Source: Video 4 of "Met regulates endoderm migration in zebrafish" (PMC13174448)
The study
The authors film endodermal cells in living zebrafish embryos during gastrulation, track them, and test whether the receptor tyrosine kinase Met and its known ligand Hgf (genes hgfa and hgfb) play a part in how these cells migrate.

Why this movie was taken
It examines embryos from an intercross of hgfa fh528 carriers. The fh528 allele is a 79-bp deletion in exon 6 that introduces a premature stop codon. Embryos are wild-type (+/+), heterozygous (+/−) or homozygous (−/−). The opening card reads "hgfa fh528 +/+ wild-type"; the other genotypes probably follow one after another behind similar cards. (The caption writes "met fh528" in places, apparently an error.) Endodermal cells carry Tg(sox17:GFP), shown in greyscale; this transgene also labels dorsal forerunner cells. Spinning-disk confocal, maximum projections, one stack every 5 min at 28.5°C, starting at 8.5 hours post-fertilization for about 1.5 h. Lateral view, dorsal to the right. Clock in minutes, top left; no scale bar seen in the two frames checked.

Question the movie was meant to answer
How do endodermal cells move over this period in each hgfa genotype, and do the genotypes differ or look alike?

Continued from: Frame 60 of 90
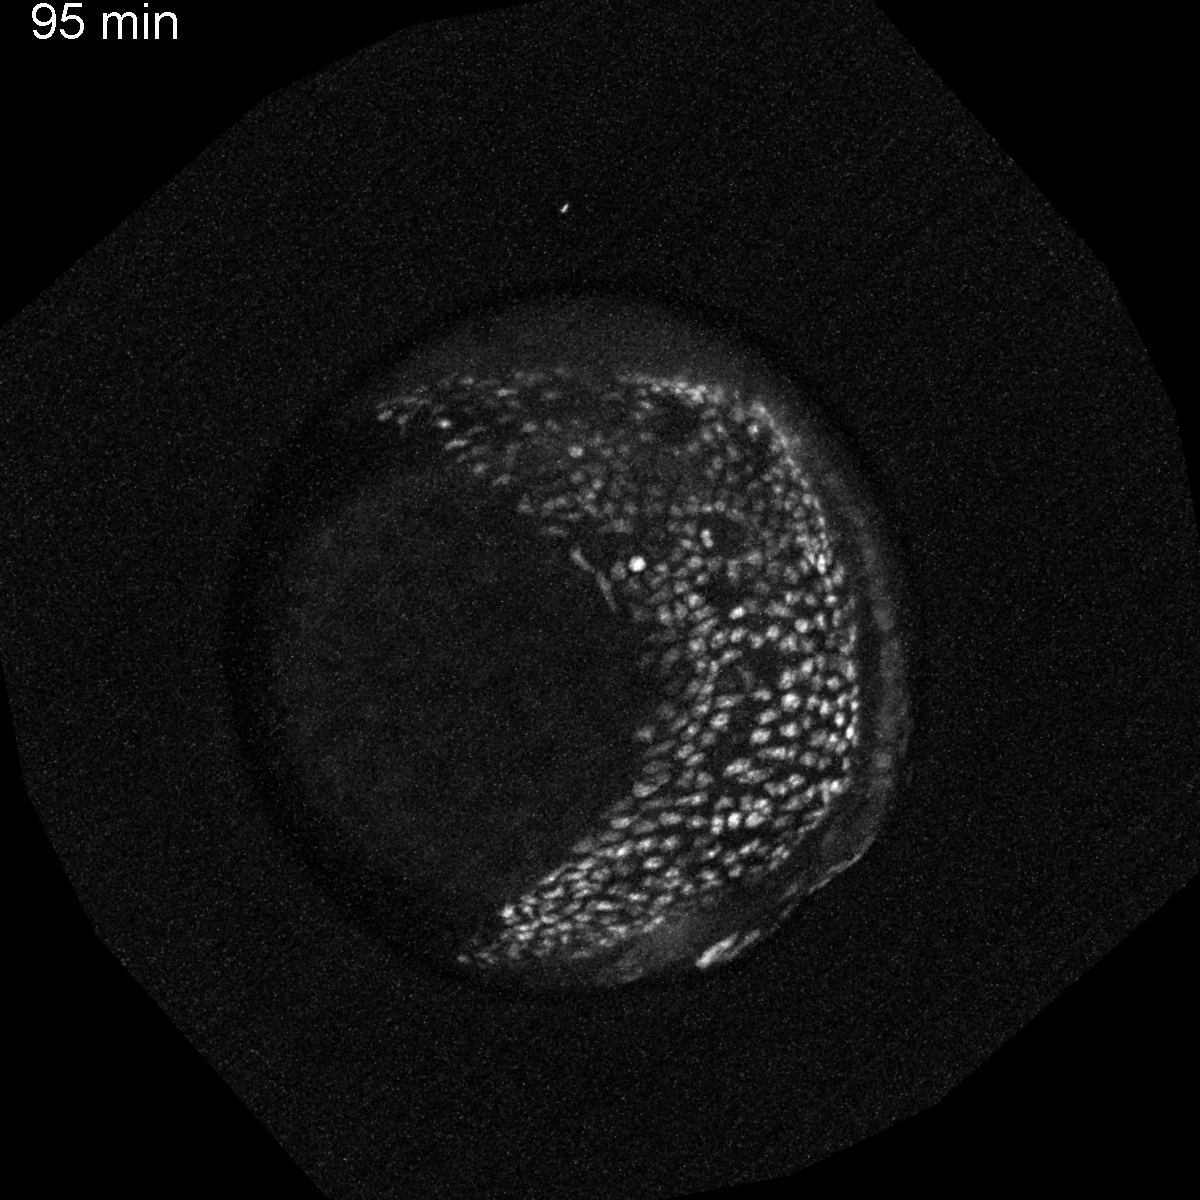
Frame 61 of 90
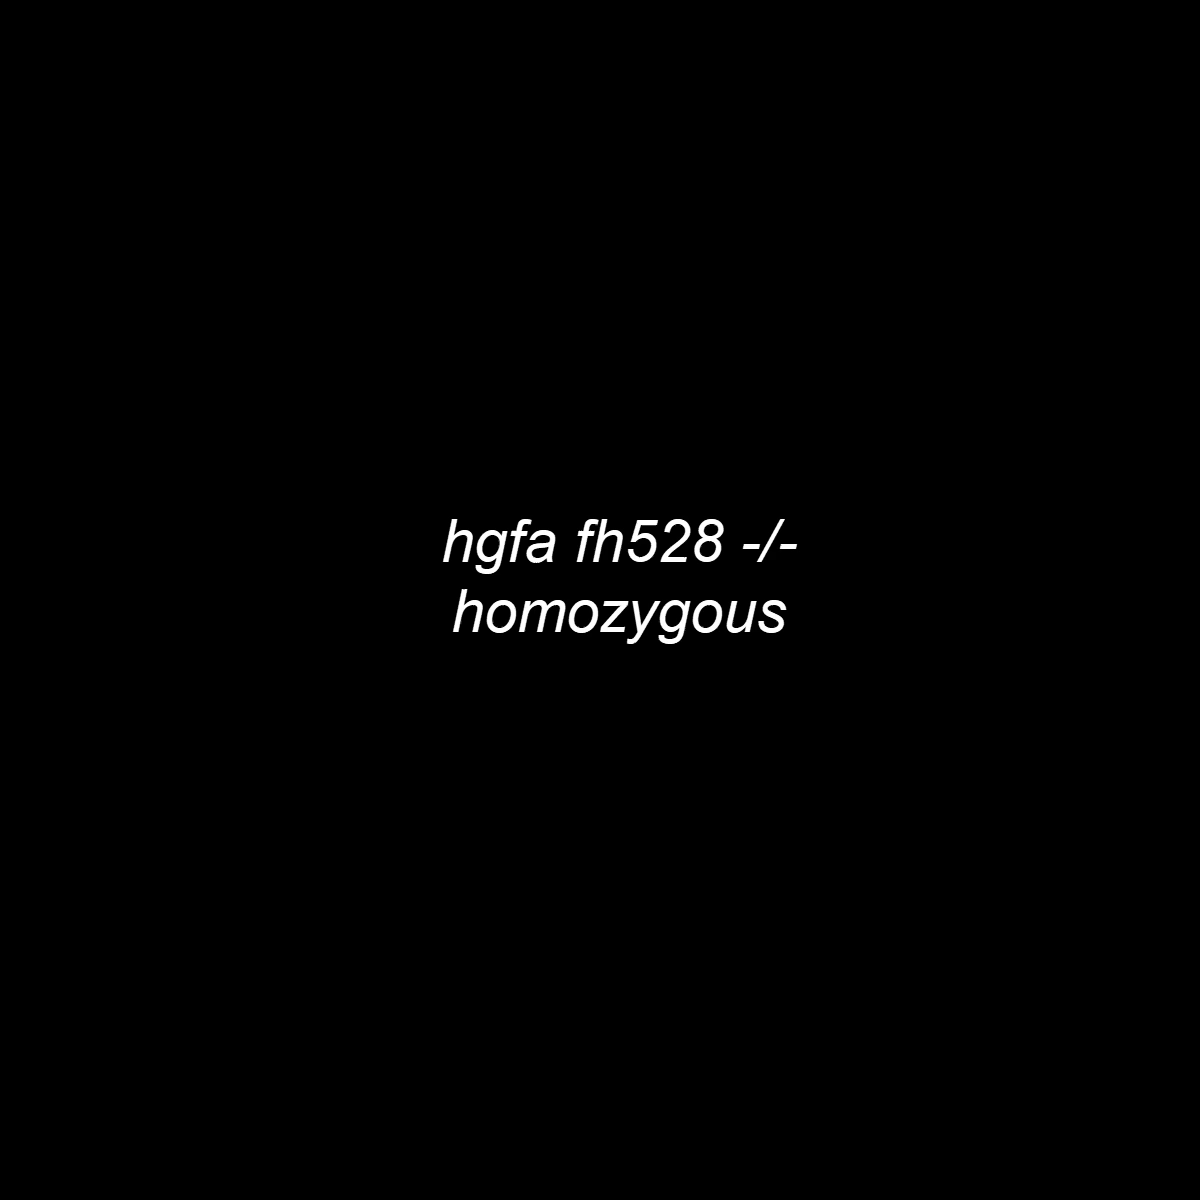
The heterozygous film has ended and a card introduces the homozygous hgfa sibling, so no endoderm is visible and its migration cannot yet be judged. The heterozygous flank cell that had just rounded up also stays unresolved.

This is the decisive embryo, because both its own hgfa copies carry the early stop. In mammals, Hgf needs its protease-like β chain to activate Met fully, and a stop in exon 6 should remove that chain, although a shortened fragment might still bind Met. In zebrafish, a different early stop in hgfa alone impairs later thyroid growth (PMC11009301), so hgfb does not cover for it everywhere. If endodermal cells need Hgfa to move, they should advance more slowly than siblings at the same clock time, whose trailing cells sped up from about 1 to about 2 µm/min, or lose their dorsal orientation. If movement looks the same, Hgfa is probably dispensable here, or hgfb, maternal hgfa product or upregulated related genes may cover for it. A normal result would therefore not by itself rule out a role for Met.

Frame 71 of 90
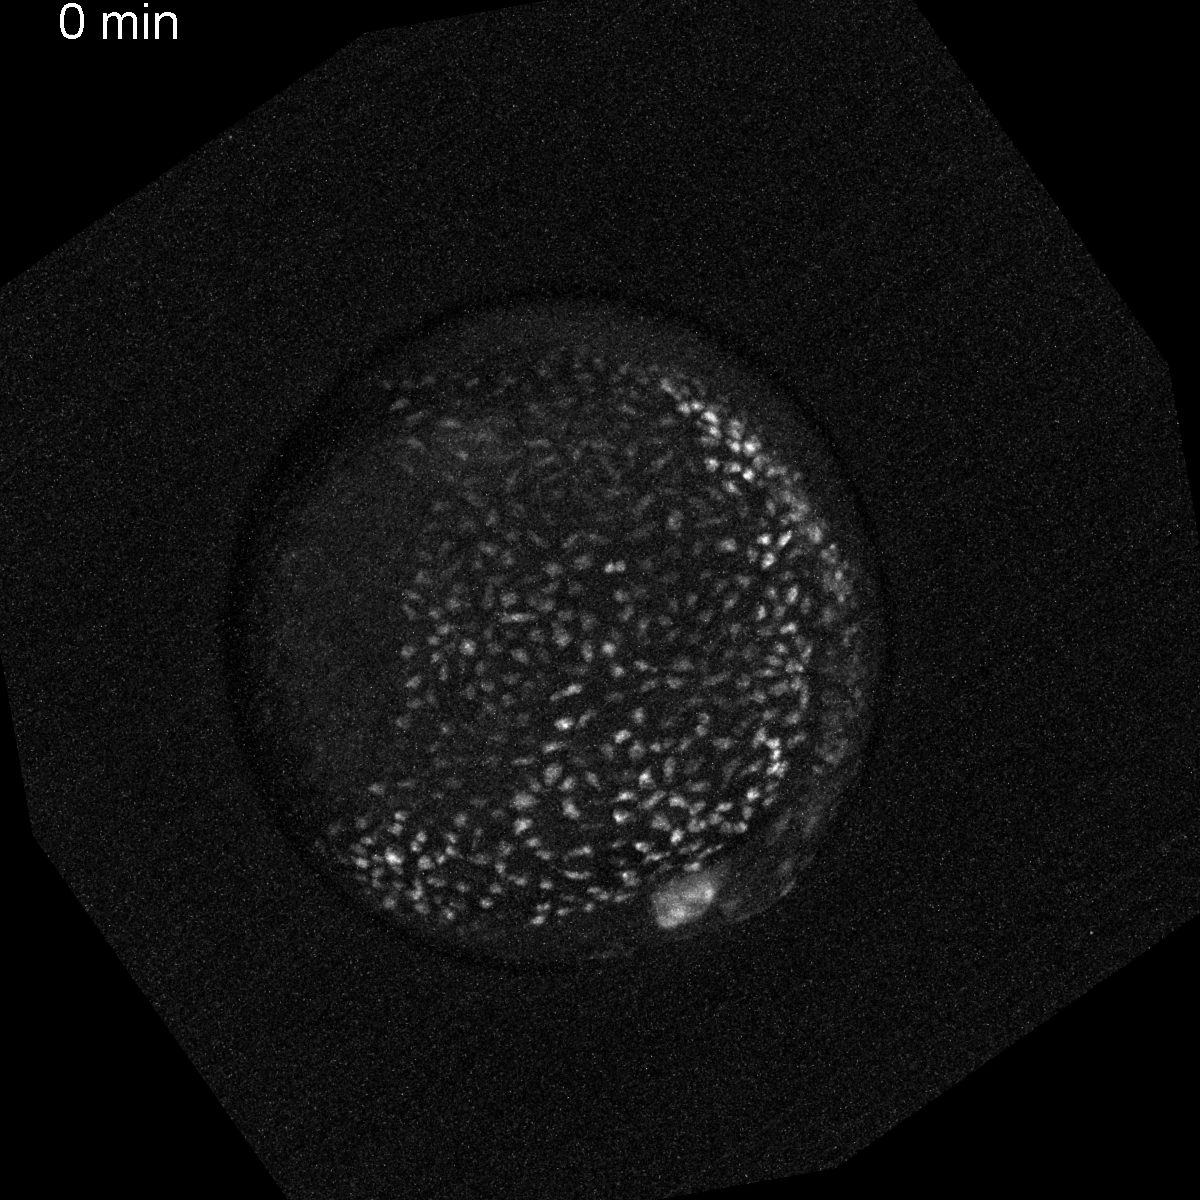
In this homozygous hgfa sibling at 0 min, the endoderm has internalised and spread over the yolk as hundreds of separate sox17:GFP cells, so these earlier steps do not need an intact zygotic hgfa copy. Maternal hgfa product, if the heterozygous mother supplied any, would be likeliest to help at these early stages.

The layout broadly matches the siblings: dimmer cells on the anterior and ventrolateral flank, brighter crowded cells beside the midline and near the margin, and a mostly empty strip at the midline. The dorsal forerunner cells form a compact, bright cluster at the dorsal margin, so that lineage is also present.

Posterior-flank and dim anterior-flank cells are mostly elongated along the ventral-to-dorsal direction, whereas mid-flank cells are rounder and point in mixed directions. The mid-flank ventral edge already lies dorsal to cells near the margin, suggesting that uneven convergence has begun. A bright close pair in the mid-flank is probably newly divided. Whether the trailing cells now speed up from about 1 to 2 µm/min, as the siblings' did, is the real test.

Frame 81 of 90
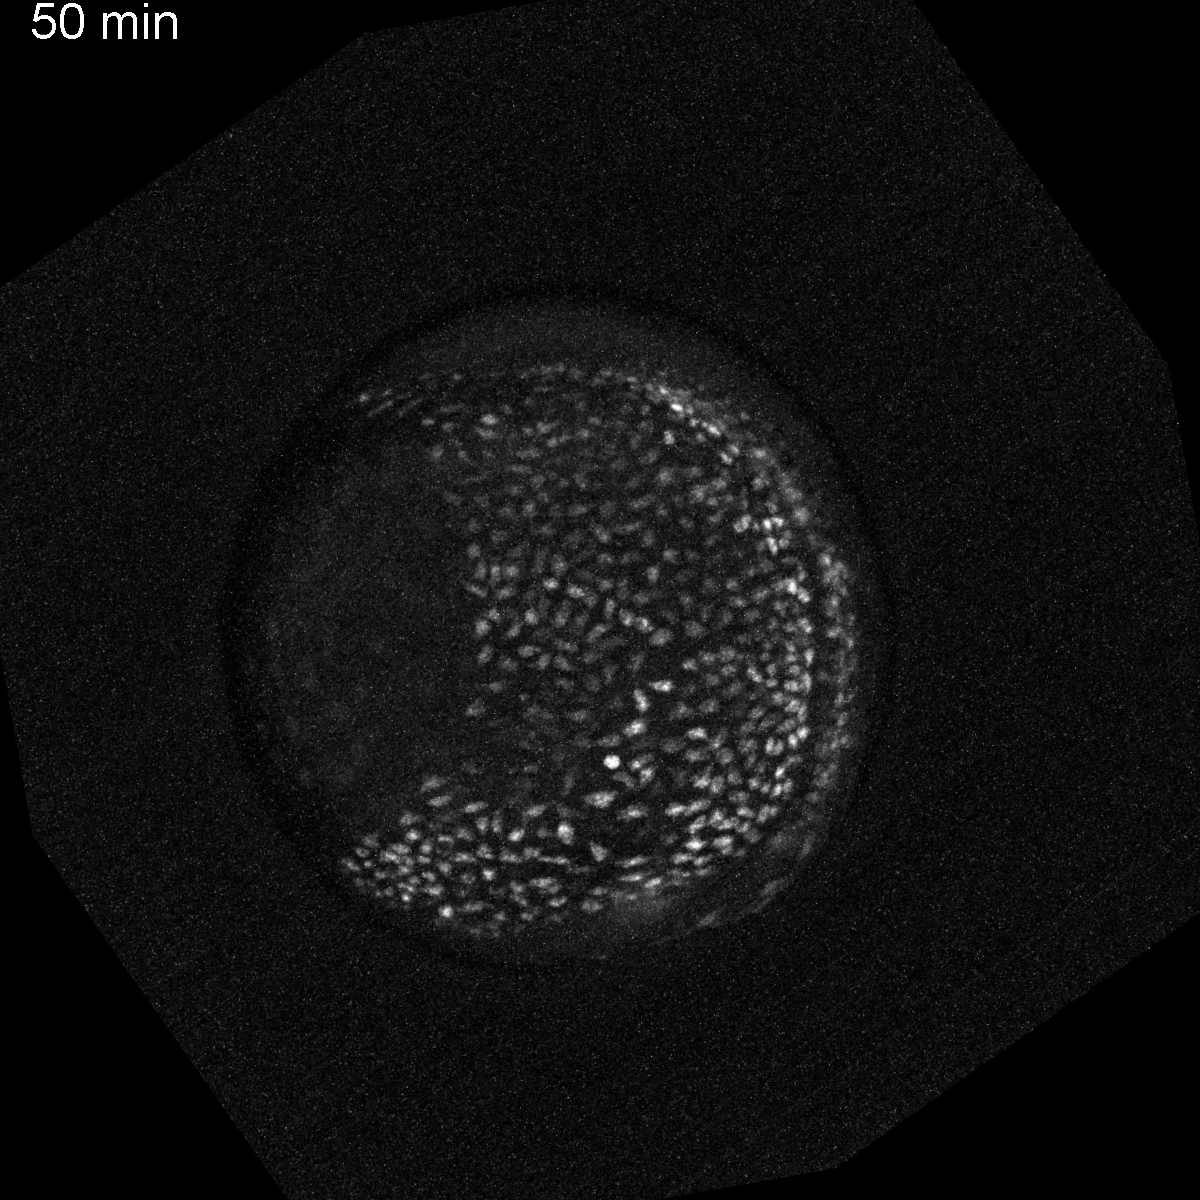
The homozygous hgfa endoderm is converging dorsally, so these cells can start and sustain directed migration without an intact zygotic hgfa copy. Over 50 min the mid-flank ventral edge retreats while the inner edge beside the midline holds and tightens, and endoderm across the axial strip forms a clearer matching row. Cells near the margin still reach far ventrally, moving dorsally at only about 0.5–1 µm/min, and an anterior row still extends ventrally, repeating the siblings' pattern.

Trailing flank cells speed up from about 1.2 µm/min in the first 25 min to about 1.8 µm/min in the next (same 0.7 mm assumption). Over the same clock time the heterozygote's went from about 1.1 to 1.9, and wild type's from about 0.7 to 1.1. This start is therefore not slow, and acceleration is shared by all three embryos.

Proliferation continues: a mid-flank cell brightens at 10 min and is a close pair at 15 min, while a posterior-flank cell is bright and round by 45–50 min, probably entering mitosis. The forerunner cluster fades and spreads at the margin, probably carried vegetally by epiboly.

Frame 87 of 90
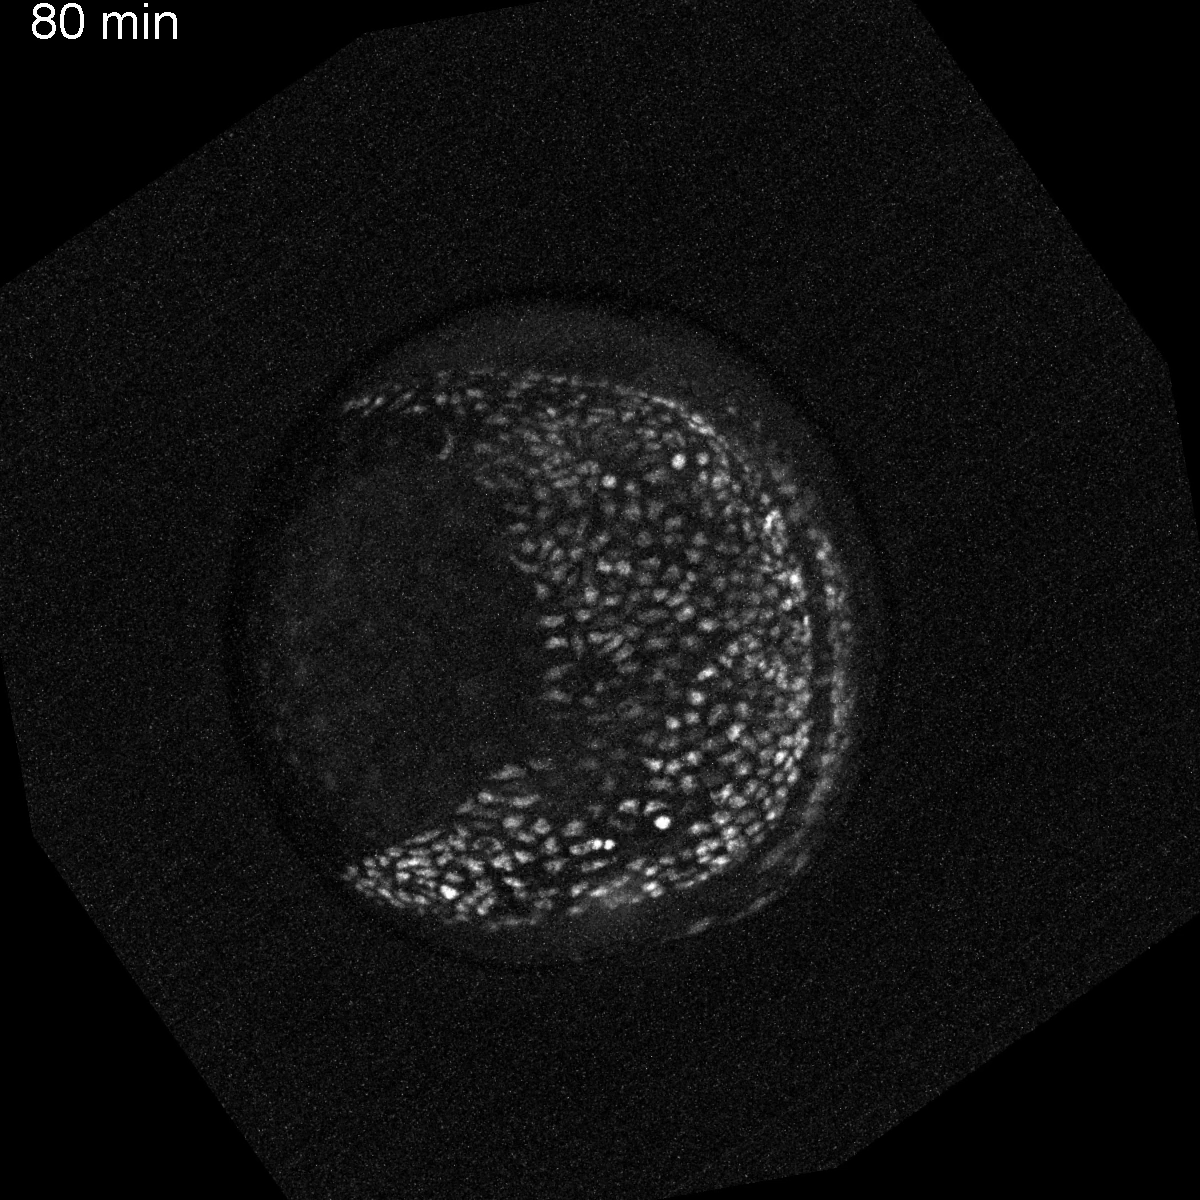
The homozygous hgfa endoderm now converges at its heterozygous sibling's pace and faster than wild type at this clock time. Over these 30 min trailing flank cells move, and the mid-flank ventral edge retreats, at roughly 2–2.5 µm/min (same 0.7 mm assumption), while the inner edge beside the midline holds and cells between them pack more closely. Intact zygotic Hgfa thus appears unnecessary for this movement, although hgfb or maternal product could compensate.

Regional behaviour matches too. Cells near the margin move dorsally more slowly, at about 0.5–1 µm/min; their ventral limit lies at the embryo's visible rim, so cells arriving from out of view could keep it in place. Along the midline, anterior cells drift anteriorly and those near the margin drift vegetally, lengthening the band. Cells behind the mid-flank elongate in parallel toward dorsal and slightly anterior, and one thin, curved cell lags at the anterior-ventral edge.

Mitosis continues alongside migration. The posterior-flank cell that was round at 45–50 min is probably the close pair seen nearby at 55; a neighbour rounded at 55–60 min is a pair at 65. Another divides between 75 and 80 min, while other newly bright, round cells remain undivided.

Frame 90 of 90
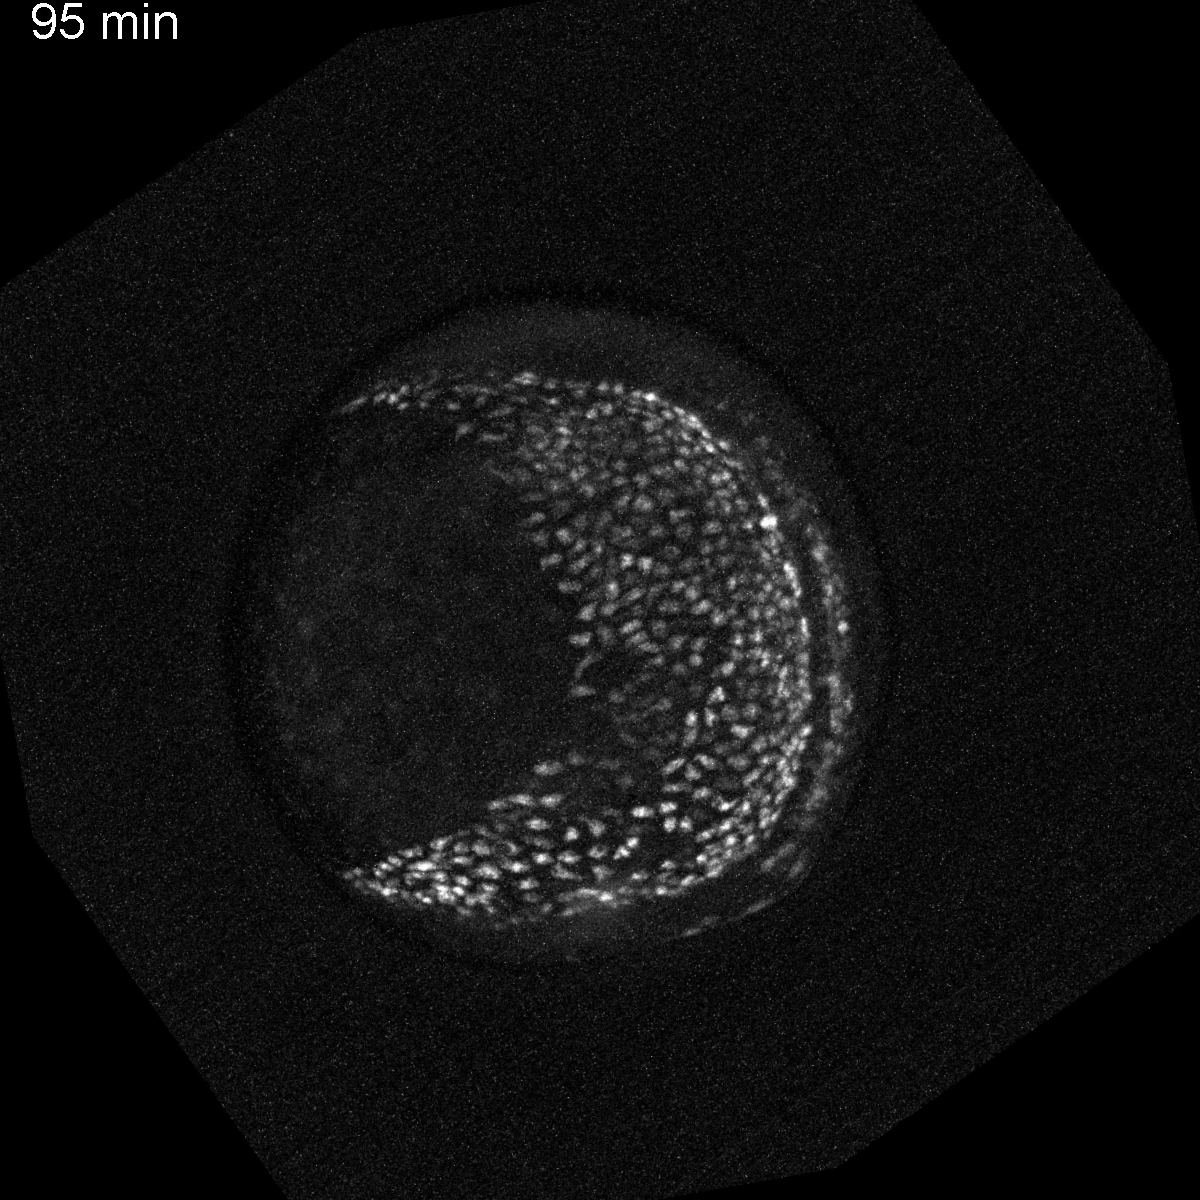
The homozygous hgfa endoderm keeps converging to 95 min, the same end point as its siblings. The mid-flank ventral edge retreats at about 2 µm/min (same 0.7 mm assumption), while the inner edge beside the midline holds and the cells between pack into a tighter array. Elongated trailing cells still point dorsally. Cells near the margin keep moving dorsally at roughly half to a third of that pace, although their visible ventral limit barely shifts. The curved anterior-ventral straggler straightens and closes on its neighbours, so it was delayed rather than unable to move.

Division also continues: the very bright posterior-flank cell at 80 min is a pair at 85 min, and its daughters dim and separate by 95 min. Two anterior-flank cells that were round at 80 min are also pairs at 85. A cell beside the midline brightens at 95 min, perhaps entering mitosis.

All three genotypes therefore share the same broad pattern, suggesting that intact zygotic Hgfa is dispensable for this convergence. Compensation by hgfb or maternal product remains possible, and one embryo each cannot exclude subtle changes in speed or directionality; that needs tracking across many embryos.

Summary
Zebrafish endodermal cells migrate between yolk and mesoderm and, late in gastrulation, converge dorsally to gather the future gut tissue. From other work, dorsal convergence follows a random walk and begins at about 75% epiboly (PMC5450312), and Cxcl12–Cxcr4a signalling helps coordinate the cells with mesoderm. Each embryo was followed for 95 min from about 8.5 hpf. At 0 min the sox17:GFP endoderm was already internalised and spread over the flank as separate cells, denser beside the dorsal midline. The mid-flank ventral edge then retreated dorsally, its trailing cells speeding up from about 1 to about 2 µm/min if the embryo is 0.7 mm across, while the inner edge held beside a bare axial strip. The cells between were compressed, their spacing falling from about 22–24 to 19–22 µm, but small gaps remained. Along the midline, anterior cells drifted anteriorly while those near the margin stayed or drifted vegetally, so the layer lengthened as it narrowed. Many trailing cells pointed dorsally, so the population shared a direction without forming a closed sheet. Cells near the margin also moved dorsally, more slowly. Scattered cells rounded up and became close pairs within 5–10 min, so proliferation accompanied migration. Forerunner clusters faded at the margin, probably carried vegetally by epiboly.

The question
The movie answers this partly. The endoderm converges dorsally in the same broad pattern in wild type (frames 11–30), heterozygote (41–60) and homozygote (71–90). Tracked cells averaged 1.2–1.4 µm/min in all three. Trailing flank cells accelerated in each: about 0.7 to 1.6 µm/min in wild type, 1.1 to 2.0 in the heterozygote and 1.2 to 2.1 in the homozygote by 50–75 min, slowing slightly afterwards. The homozygote was thus no slower than its siblings at any time; wild type, which began with its endoderm spread further ventrally, was slowest, probably from staging or mounting. Intact zygotic Hgfa therefore appears dispensable for this movement. One embryo per genotype cannot exclude small changes in speed or directionality: a wild type in the companion met fh533 movie already moved its trailing cells at about 2.6 µm/min at the start, so ordinary variation is large. Compensation by hgfb or maternal product remains possible, so Met itself is not ruled out.

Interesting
First, the endoderm stops beside the midline in all three embryos, leaving an axial strip nearly bare. Axial mesoderm may block the cells, as proposed for the two endodermal stripes seen flanking the notochord later (PMC5450312), or their attractant may fade there. I am confident of the stop, less so of its cause, because curvature hides some movement. Imaging labelled notochord in dorsal view, and repeating this in embryos lacking notochord, would test it.

Second, convergence is uneven: trailing mid-flank cells reach about 2 µm/min, while cells near the margin move dorsally at about 0.3–1 µm/min and their visible ventral limit barely retreats. In wild type and homozygote that limit lies near the embryo's visible rim, so cells arriving from out of view may hold it there. Guidance may also be weaker near the margin, or epiboly may pull these cells vegetally. The speed difference is clear; the cause is a guess. Tracking endoderm together with labelled mesoderm, from ventral and vegetal views, would show whether marginal cells move independently.

Third, cells divide while the population migrates, and some daughters separate within 5–10 min. Each cell may pause to round up, then recover its polarity from shared cues. Division is well supported, but the pause and recovery are untested at 5-min sampling. Faster imaging with membrane and nuclear markers, with and without blocked division, would test them.

